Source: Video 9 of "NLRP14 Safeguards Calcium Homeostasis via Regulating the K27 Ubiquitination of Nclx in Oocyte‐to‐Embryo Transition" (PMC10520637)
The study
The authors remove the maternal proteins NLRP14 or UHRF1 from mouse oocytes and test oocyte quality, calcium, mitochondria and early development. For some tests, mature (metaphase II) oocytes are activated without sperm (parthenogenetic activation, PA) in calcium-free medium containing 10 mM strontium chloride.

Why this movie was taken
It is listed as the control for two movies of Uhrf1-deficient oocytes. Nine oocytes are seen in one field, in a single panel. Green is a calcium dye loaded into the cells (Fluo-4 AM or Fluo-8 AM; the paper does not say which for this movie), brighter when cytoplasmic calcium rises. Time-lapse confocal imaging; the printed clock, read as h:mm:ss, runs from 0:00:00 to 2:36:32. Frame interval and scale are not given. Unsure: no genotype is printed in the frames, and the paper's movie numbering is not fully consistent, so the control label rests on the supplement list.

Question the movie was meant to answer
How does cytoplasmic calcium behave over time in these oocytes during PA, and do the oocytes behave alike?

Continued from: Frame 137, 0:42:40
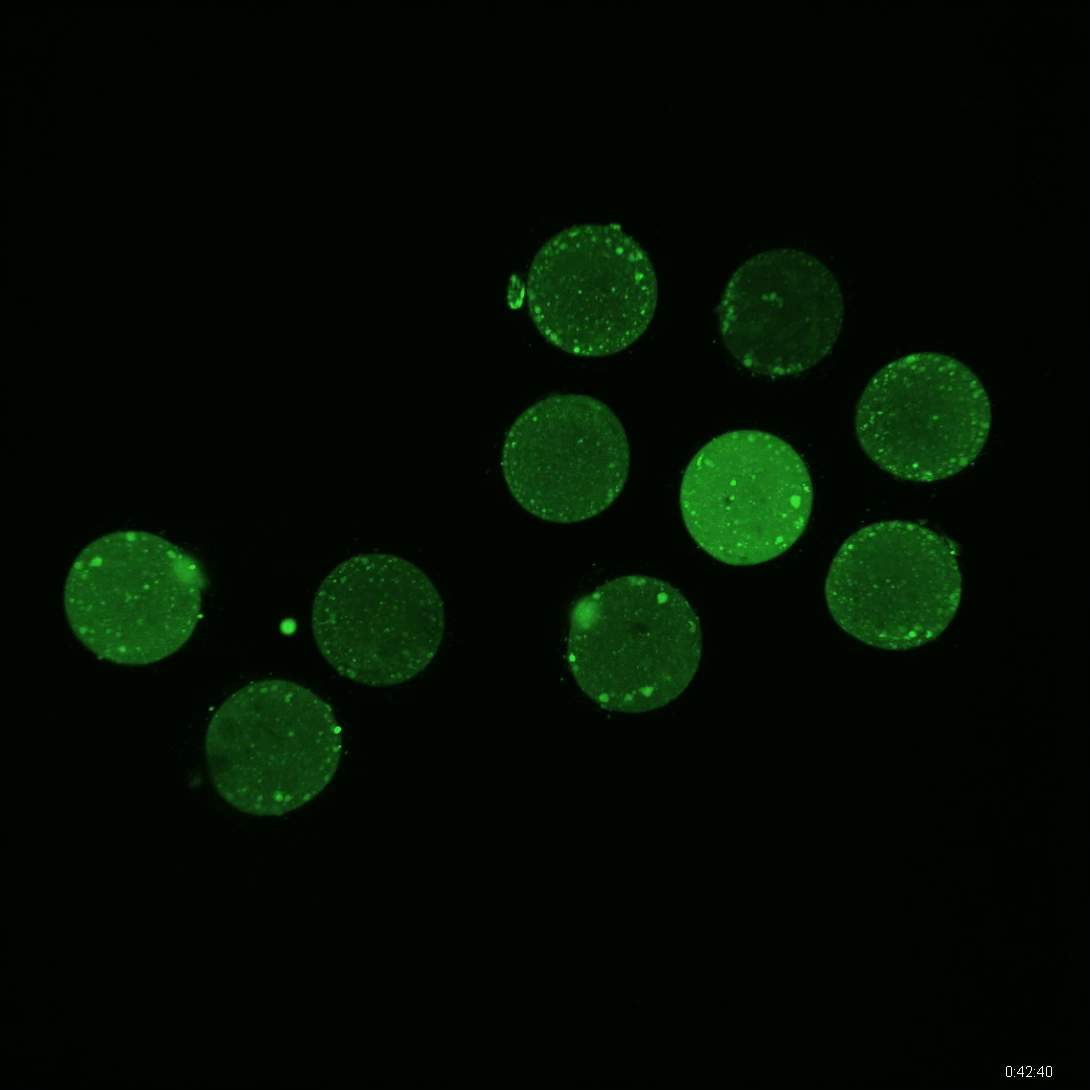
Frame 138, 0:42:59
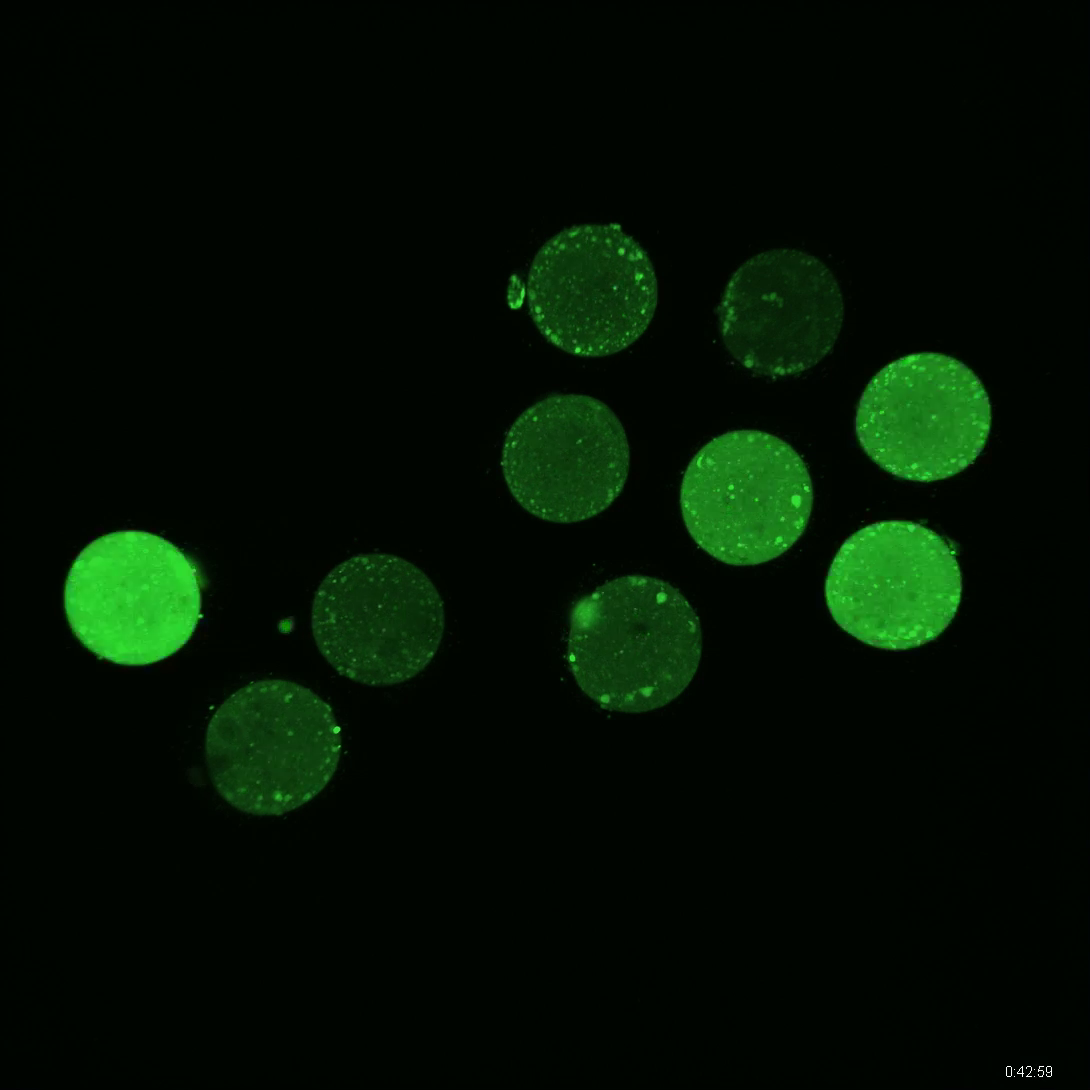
Three oocytes discharge their stores within the same 19 seconds. The leftmost goes from its resting level, the highest in the group, to the brightest cytoplasm in the group, and both outer-edge oocytes rise from low to bright throughout. This is the leftmost cell's second transient, about 13 minutes after its first, so nine of the ten have now fired repeatedly. Its stores and IP3R1 channels had therefore recovered despite the higher resting signal.

The outer-edge pair are each on a third transient, about 10 and 11 minutes after their previous onsets. They fired a minute and a half apart in the previous round, and the leftmost lies far from them, so the coincidence is probably chance rather than signalling between cells.

The central oocyte already dims within two minutes of firing, so clearance is overtaking release there. The patchy one stays silent.

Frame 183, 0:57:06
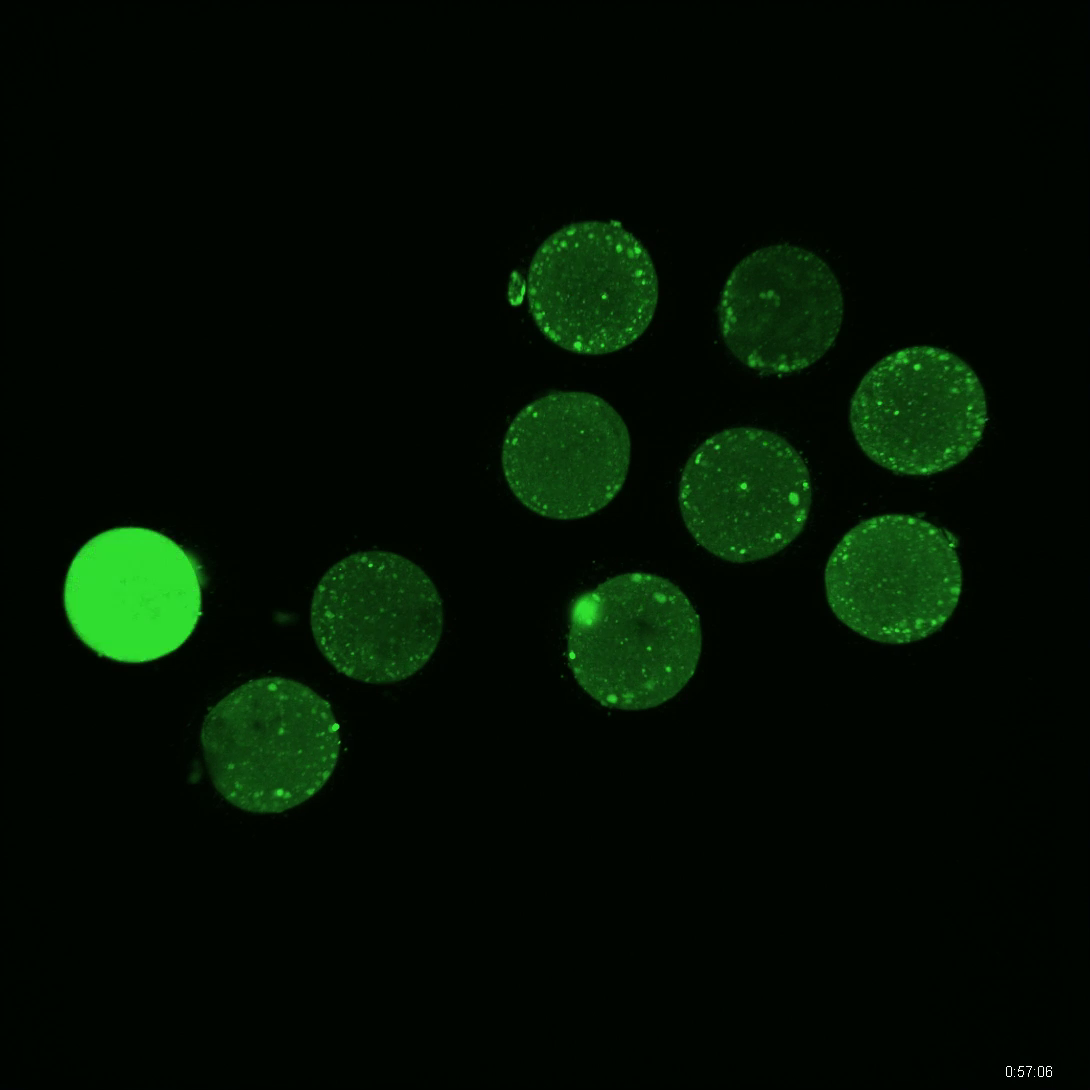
Calcium cycling continues, and seven of the nine active oocytes start a new transient in this interval. The lowest fires at 0:43:36, the uppermost and the cell beside the leftmost at 0:46:07, the lower-middle one at 0:48:00, the one below the uppermost at 0:48:56 and the upper outer-edge cell at 0:52:04. All are low again now. The uppermost manages two rounds, starting about eight minutes apart and each lasting two and a half minutes against over seven for its first, so its ER probably refills less fully or its IP3R1 closes sooner.

The leftmost refires after 14 minutes at its brightest yet, hiding its granules. The longer pause may have allowed fuller store loading, but accumulated strontium or dye could contribute, since resting signals and peaks are rising in the other cells too, and saturated signal prevents ranking peaks.

The central oocyte stays low throughout after 0:45:10, and the lower outer-edge cell after 0:46:26. The lower-middle cell's attached body brightens steadily and stays bright as its cytoplasm clears, perhaps a first polar body with poorer clearance, or a focus shift. The patchy cell remains silent.

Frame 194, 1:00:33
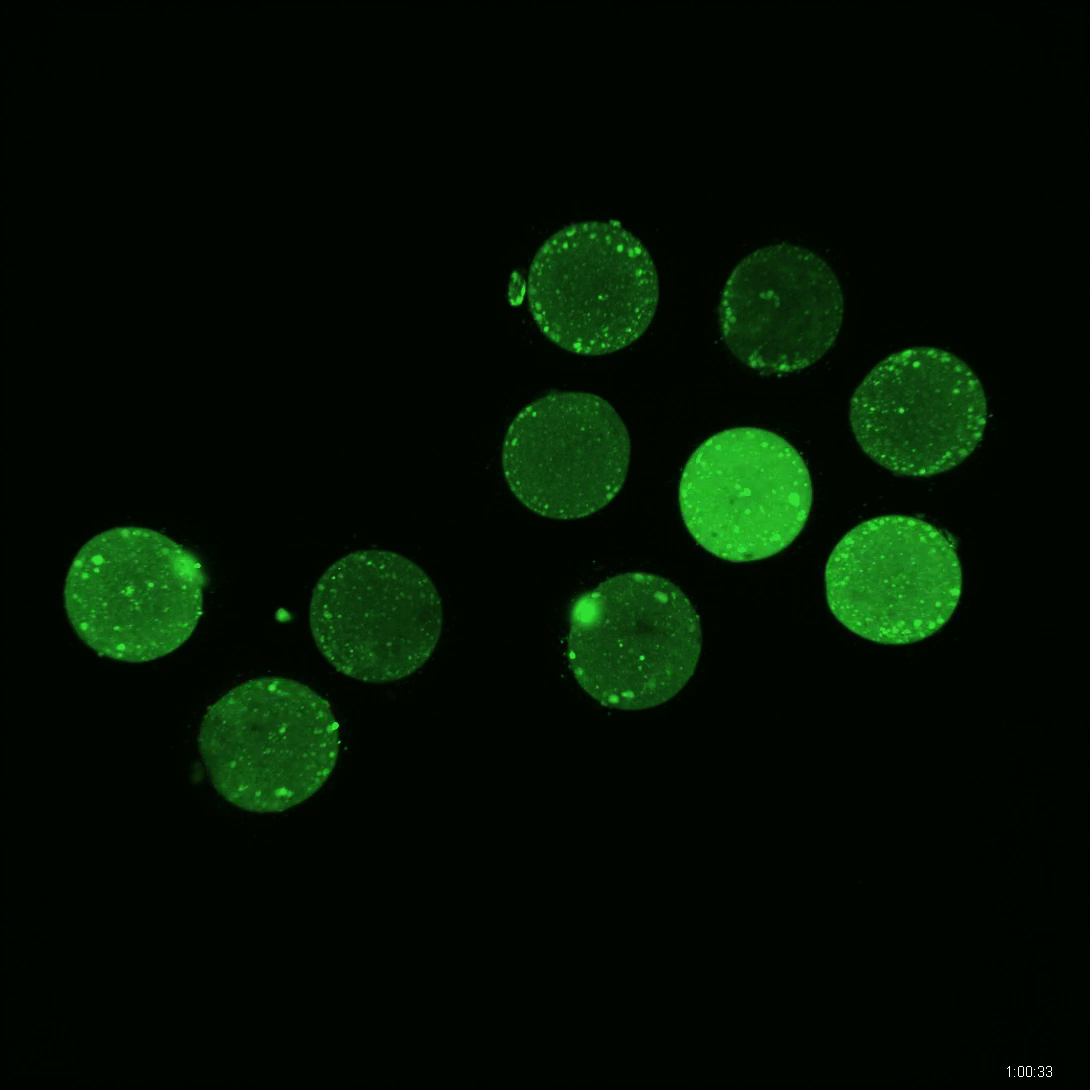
Calcium release stops abruptly in two oocytes as three others' stores remain in play. The leftmost stays near-saturated until 0:58:58, then loses most of its signal within 19 seconds. The lowest fires at 0:57:24, fades gradually, then drops close to rest by 1:00:33, a transient of about three minutes. A slow shoulder followed by collapse suggests that continued IP3R1 release partly offsets clearance until the channels close and pumps win; saturation may hide the leftmost cell's shoulder. The leftmost settles a little above its level before firing, as several neighbours do after theirs, so a slowly climbing resting signal is shared rather than a fault of this cell.

The lower outer-edge oocyte also fires at 0:57:24 but is still raised, so release or clearance differs despite matched onsets. The central oocyte fires at 1:00:33, 19 minutes after its last onset: its stores remain releasable after the longest pause so far. The upper outer-edge cell and the remaining active cells rest, and the patchy one stays silent.

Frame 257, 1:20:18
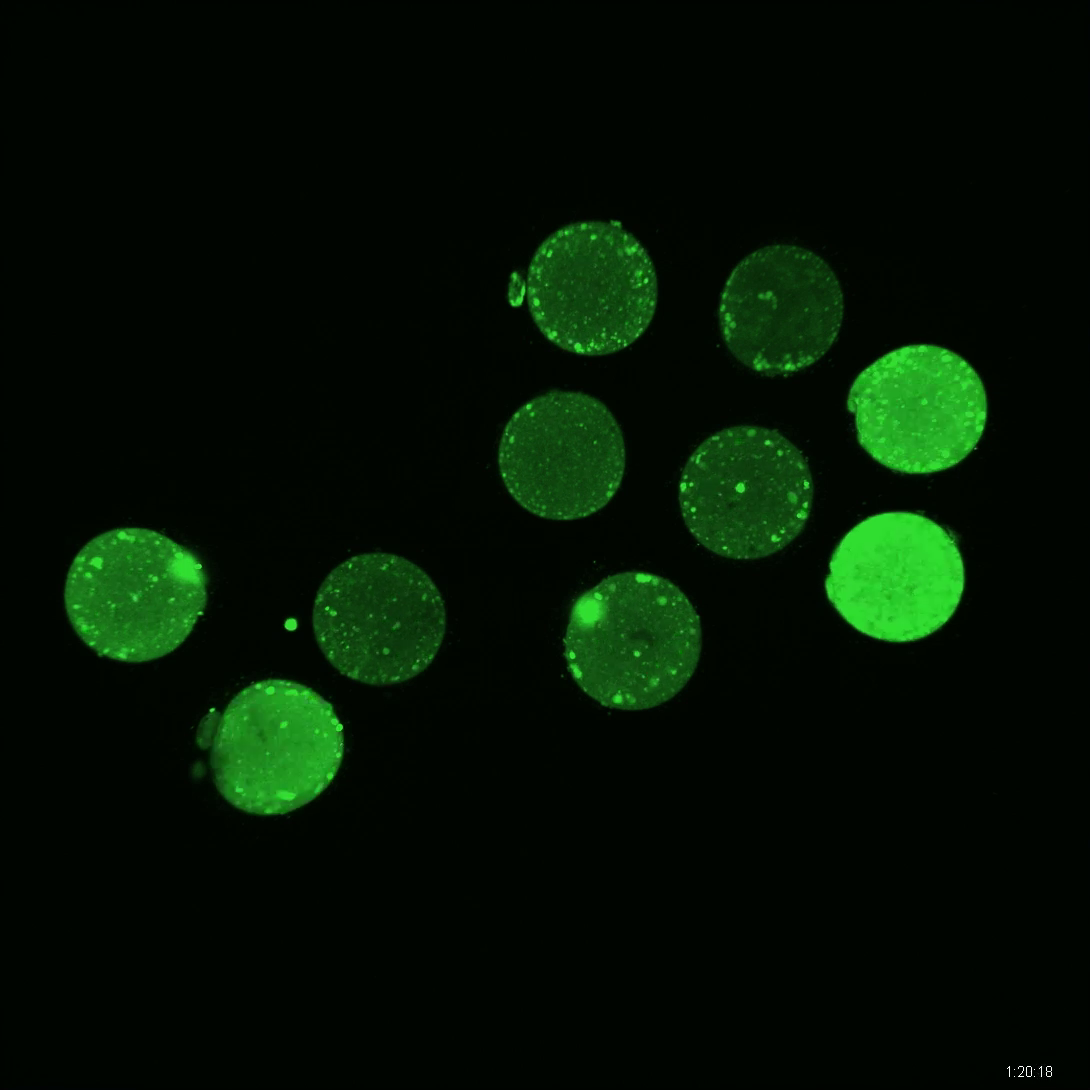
Calcium release is becoming sparser just as three oocytes show signs of meiotic exit. The central and lower outer-edge cells clear their transients and the upper outer-edge cell fires at 1:03:22; it is low by 1:06:30. After a gap of almost eight minutes without a new onset, the oocyte beside the leftmost fires from 1:11:13 to 1:13:43 and the uppermost from 1:14:40 to 1:16:32, after pauses of 25 and 21 minutes. Both outer-edge oocytes then fire at 1:18:07 and 1:18:44, and the lowest is starting to rise now. These three cells' onsets are now 15 to 23 minutes apart, against about 9 to 14 in the previous rounds. Slower store refilling or falling IP3R1 sensitivity, as M-phase kinase activity drops, could explain this.

The lowest oocyte sets off a lobe beside its faint older body, outlined from about 1:09 and distinct by 1:15, probably its second polar body, as expected if the spikes have lowered cyclin B. The lobe is still dim as the oocyte begins to brighten. Both outer-edge cells bear small bulges, possibly early extrusions. The patchy oocyte remains silent.

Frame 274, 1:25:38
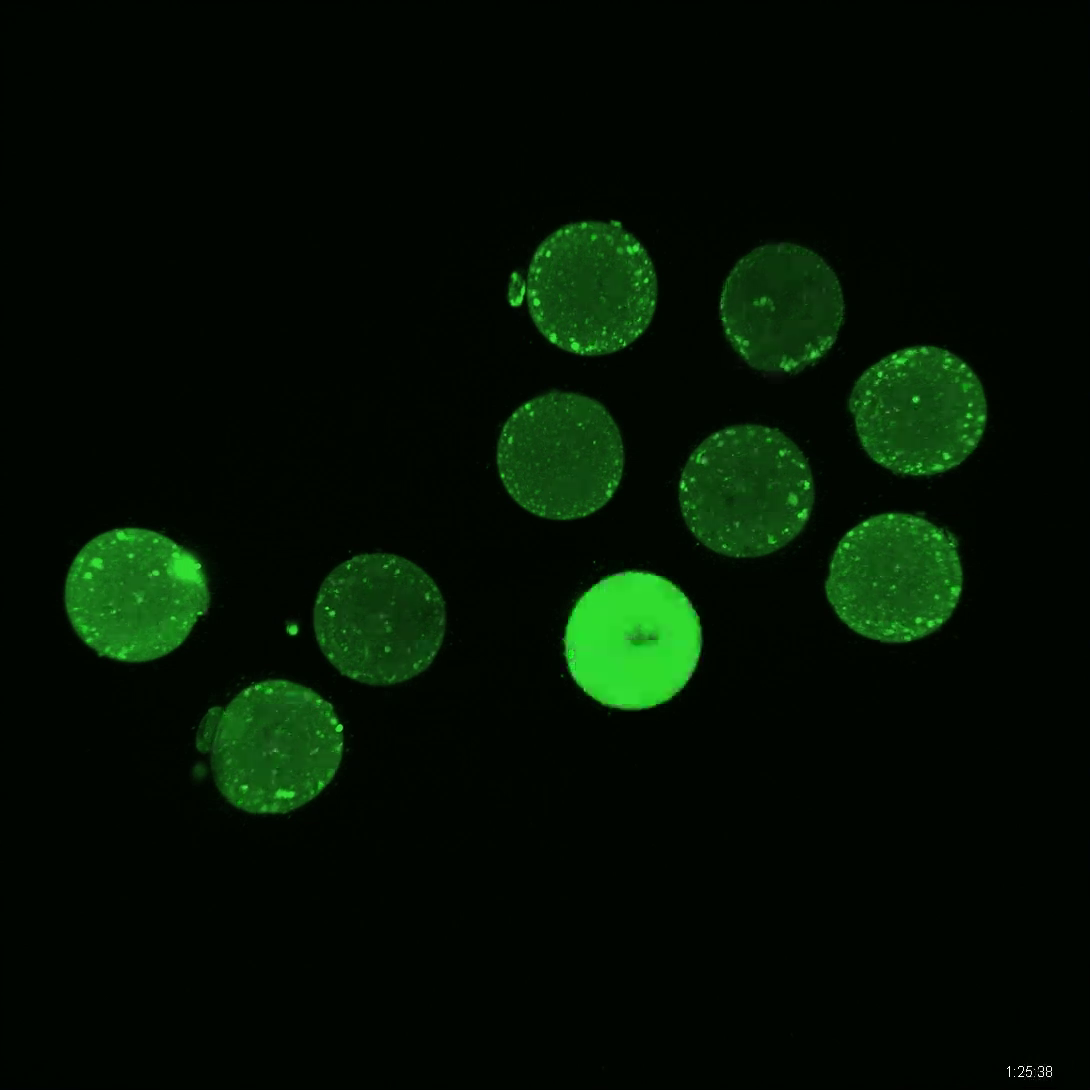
Release and recovery continue at a low rate. Both outer-edge oocytes lose most of their calcium signal within 57 seconds, reaching near rest by 1:21:15. The lowest oocyte was still climbing at 1:20:18: it is near-saturated by 1:20:36, fading at 1:22:11 and low by 1:22:49. Its intermediate level probably caught release building toward full IP3R1 recruitment.

The lowest oocyte's lobe brightens one step after the oocyte starts to rise and dims with it. Calcium may pass through a remaining cytoplasmic bridge, or the lobe may release its own stores; glare could add some signal. The older faint body changes little. The outer-edge bulges do not grow, so extrusion there remains unproven.

The lower-middle oocyte fires at 1:25:38, about 38 minutes after its last onset, so its stores remain releasable after a long pause. Its dark patch persists at peak, suggesting a structure that excludes dye. The leftmost keeps its higher resting signal; the patchy oocyte remains silent.

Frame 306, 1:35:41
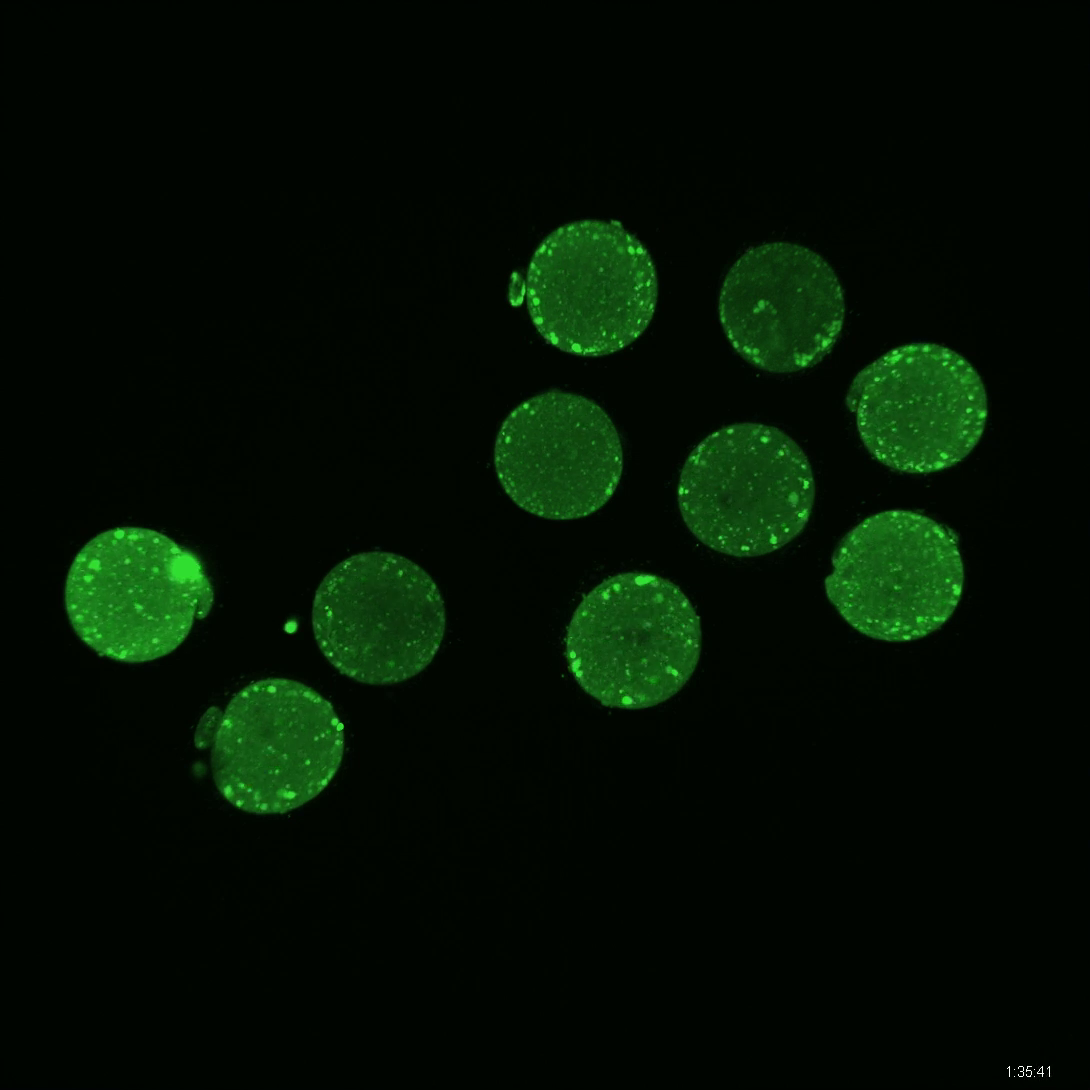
Calcium cycling enters a lull while meiotic exit becomes clearer. The lower-middle oocyte ends its transient: its cytoplasm is still bright at 1:27:12, lies near rest by 1:29:05 and stays low, so IP3R1 release has closed and the pumps have won. The bright body that had sat against this oocyte for about an hour, steadily gaining signal, loses it all within 19 seconds at 1:29:42. So sudden a loss fits a first polar body that lyses and spills its dye, or one that rolls out of focus, rather than calcium clearance. No other oocyte fires in these ten minutes.

Meanwhile both outer-edge oocytes deepen the cleft around their bulges, and the leftmost pinches out a lobe beneath its bright body. These are probably second polar bodies, with anaphase II and asymmetric cytokinesis following cyclin B loss. Falling M-phase kinase activity may also be making IP3R1 less sensitive, but oocytes without visible extrusion are quiet too, so store or strontium limits remain possible. The leftmost keeps its higher resting signal, and the patchy oocyte is still silent.

